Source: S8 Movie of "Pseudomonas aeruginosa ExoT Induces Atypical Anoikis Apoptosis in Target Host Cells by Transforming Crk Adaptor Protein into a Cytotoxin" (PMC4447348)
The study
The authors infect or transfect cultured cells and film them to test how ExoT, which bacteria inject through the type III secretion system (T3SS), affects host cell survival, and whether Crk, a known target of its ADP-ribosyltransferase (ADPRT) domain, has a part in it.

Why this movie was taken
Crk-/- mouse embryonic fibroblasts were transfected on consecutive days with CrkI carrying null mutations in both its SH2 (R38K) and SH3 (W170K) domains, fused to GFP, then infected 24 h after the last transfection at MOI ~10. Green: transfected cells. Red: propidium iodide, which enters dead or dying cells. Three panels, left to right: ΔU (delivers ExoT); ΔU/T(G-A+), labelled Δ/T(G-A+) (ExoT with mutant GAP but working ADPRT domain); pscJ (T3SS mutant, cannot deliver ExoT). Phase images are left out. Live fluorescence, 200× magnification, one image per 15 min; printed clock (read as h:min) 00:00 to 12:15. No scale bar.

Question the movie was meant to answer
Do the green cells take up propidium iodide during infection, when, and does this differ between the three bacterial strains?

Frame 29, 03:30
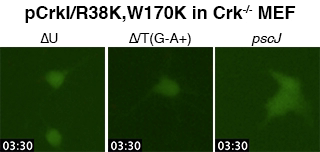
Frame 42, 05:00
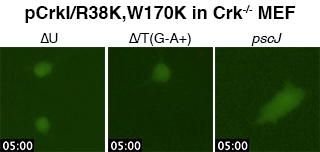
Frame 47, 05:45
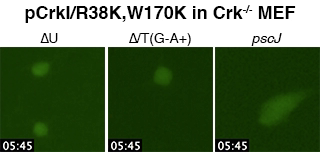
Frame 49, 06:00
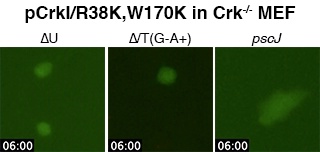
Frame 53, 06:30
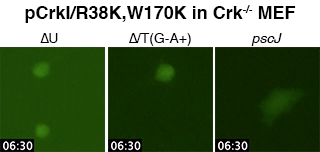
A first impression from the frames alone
GAP-deficient ExoT strain collapses a fibroblast lacking binding-competent CrkI, yet the cell stays sealed for over nine hours. Seen: the Δ/T(G-A+) cell goes from broad to a compact body with thin arms by 02:45, no later than the ΔU cells (02:45-03:15). It then excludes propidium iodide and keeps GFP to 12:15. Known: ADPRT modifies Crk, and the GAP domain inactivates Rho-family GTPases; ADPRT activity can also round cells in other systems. Inference: in this cell, rounding needs neither GAP activity nor Crk that can bind partners, so loss of adhesion and membrane death look like separable outputs of the toxin. CrkL, actin or the injection apparatus itself could drive the collapse. The pscJ cell stays spread, but that strain lacks the whole injection system as well as ExoT.

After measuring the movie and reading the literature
Cells without working Crk round up, stay sealed
In 6 of 6 filmed mouse cells without working Crk, bacteria that inject ExoT (a version with its GAP half disabled in 2 of the 6) were followed by lasting rounding within about five hours, and none of the six took up a dead-cell dye before filming stopped at 12 to 15 hours; whether the toxin itself causes the rounding was not tested.

The controls that would name the cause, a dead ExoT and an effectorless strain with a working T3SS in Crk-null cells, were not filmed and cannot be supplied here. What follows is a description of six cells.

A fibroblast lacking Crk, carrying a CrkI unable to bind through SH2 or SH3, collapses when given ExoT with its GAP half disabled. Its area falls from 1055 px at 02:00 to 263 px at 04:00, it trails thin arms, and it ends nearly circular. Two cells given full ExoT do the same; the pscJ cell does not. The matching GFP-only Crk-null movie repeats it in 3 of 3 cells, one with GAP-mutant ExoT. In total 6 of 6 round lastingly, 2 of them with GAP-mutant toxin.

Against a clean contrast, one of two pscJ cells also rounded, from about 06:30 to 08:00, then re-spread, and compact bodies appear at the edge of the uninfected double-mutant panel. So it is persistence and timing, not rounding itself, that sets the ExoT-exposed cells apart. Early blur also exaggerates the shrinkage.

None of the six takes up propidium iodide while filmed. In this movie the tracked cell's red is display bleed (excess 0 to +2), against +98 to +205 in dead neighbours. With CrkI restored, infected cells turn red between about 05:30 and 09:00.

'Sealed' must not be read as 'spared'. The published bars give double-mutant cells about 61% cytotoxicity with this strain and 55% with pscJ, and ExoT-exposed GFP-only Crk-null cells die at a mean of about 14-15 h, after this film ends. HeLa, which have Crk, also round hours before dye entry. What is missing is early death.

That ADPRT acts on CrkL or actin is inference: a biochemical study supports both, while another states CrkL is not a target.

The paper prints these cells and round GFP-only cells, confirms no Crk band, and shows that the double mutant leaves focal adhesions intact without infection, but the passages read discuss only death. The nearest work found Crk-deficient epithelial cells round less, yet still round, under ExoT, and that ADPRT drives rounding in the parental line. What remains new is small: GAP-mutant ExoT in a Crk-null fibroblast, with hours of dye exclusion, in two cells. It is worth a count, because a model in which modified Crk breaks adhesion and so kills would not predict lasting collapse without Crk.

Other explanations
1. The T3SS apparatus, not ExoT. For: pscJ lacks the whole apparatus and no effectorless control was filmed. Against: the paper says apparatus-only damage is necrotic and abrogated by ExoT; here 0 of 6 cells take up dye. In NCI-H292 cells, strains lacking ExoS and ExoT cause much less retraction. About 18%; untested here.

2. Spontaneous or general infection-stress rounding, or choice of example cells. For: 1 of 2 pscJ cells compacts for about 1.5 h, compact bodies appear in the uninfected panel, and background death is high. Against: rounding in the 6 ExoT-exposed cells is persistent and clustered at 02:30-05:30; the pscJ cell re-spread. About 15%.

3. Residual GAP activity of R149K ExoT. Not measured; R149K is listed as the GAP point mutation. About 5%.

4. Defocus or display scaling. Inflates the shrinkage, but cannot give arms, final circularity and repetition in S5. Under 3%.

5. The dye delay is ordinary rather than due to missing Crk. In Crk-containing HeLa, phase-bright area peaks at 04:00 (ΔU 3.2 to 14.9%) with PI area 0.02%; PI reaches 6% at 12:00 and 20% at 20:00. For the 'stays sealed' half this is at least part of the truth. Against it being everything: CrkI-restored cells in S6 die at about 05:30-09:00, and Fig 5B-C show higher and earlier death with CrkI.

6. CrkL modification against actin modification: the evidence cannot choose.

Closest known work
Nearest: PMC12770572 (opened; 2025). Same: Crk-deficient cells still round under ExoT, though less; in wild-type cells GAP-mutant ExoT rounds cells and ADPRT is the driver; effectorless and dead-toxin controls done. Differs: human NCI-H292 cells with residual Crk, PAO1 strains co-injecting ExoY. Left as new: a knockout fibroblast line with no Crk band, GAP-mutant ExoT in Crk-null cells (2 cells), and single-cell dye exclusion for hours after rounding.

PMC9787417 (opened): ExoT modifies actin and CrkL in vitro; no Crk-null infection. It conflicts with PMC12770572 over CrkL.

PMC4447348 (source, opened): pictures it, discusses only death.

PMC6145893 (opened): GAP and ADPRT death routes; GAP rounds cells.

PMC3842252 (not opened): effectorless PA103 still injures lung; a lead for the apparatus rival.

Garrity-Ryan 2004 on the ADPRT domain is cited in S1 Table; not found by search, not read.

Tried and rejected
Defocus and display scaling: inflate early area, do not explain the collapse. Hidden PI uptake: none found in this movie with a probe that finds its dead nuclei. 'Rounding absent without T3SS': withdrawn; the S5 pscJ cell rounds briefly. 'Uninfected cells never compact': withdrawn, compact bodies at the S7 edge. 'CrkI-restored cells die while still elongated': narrowed; the GAP-mutant S6 object stays irregular (0.45-0.6) until about 06:30, but the ΔU S6 bodies reach circularity 0.9-1.1, so no general claim. HeLa S3 as rounding without death: rejected, Mock is round too. 'Loss of adhesion': not shown, no marker.

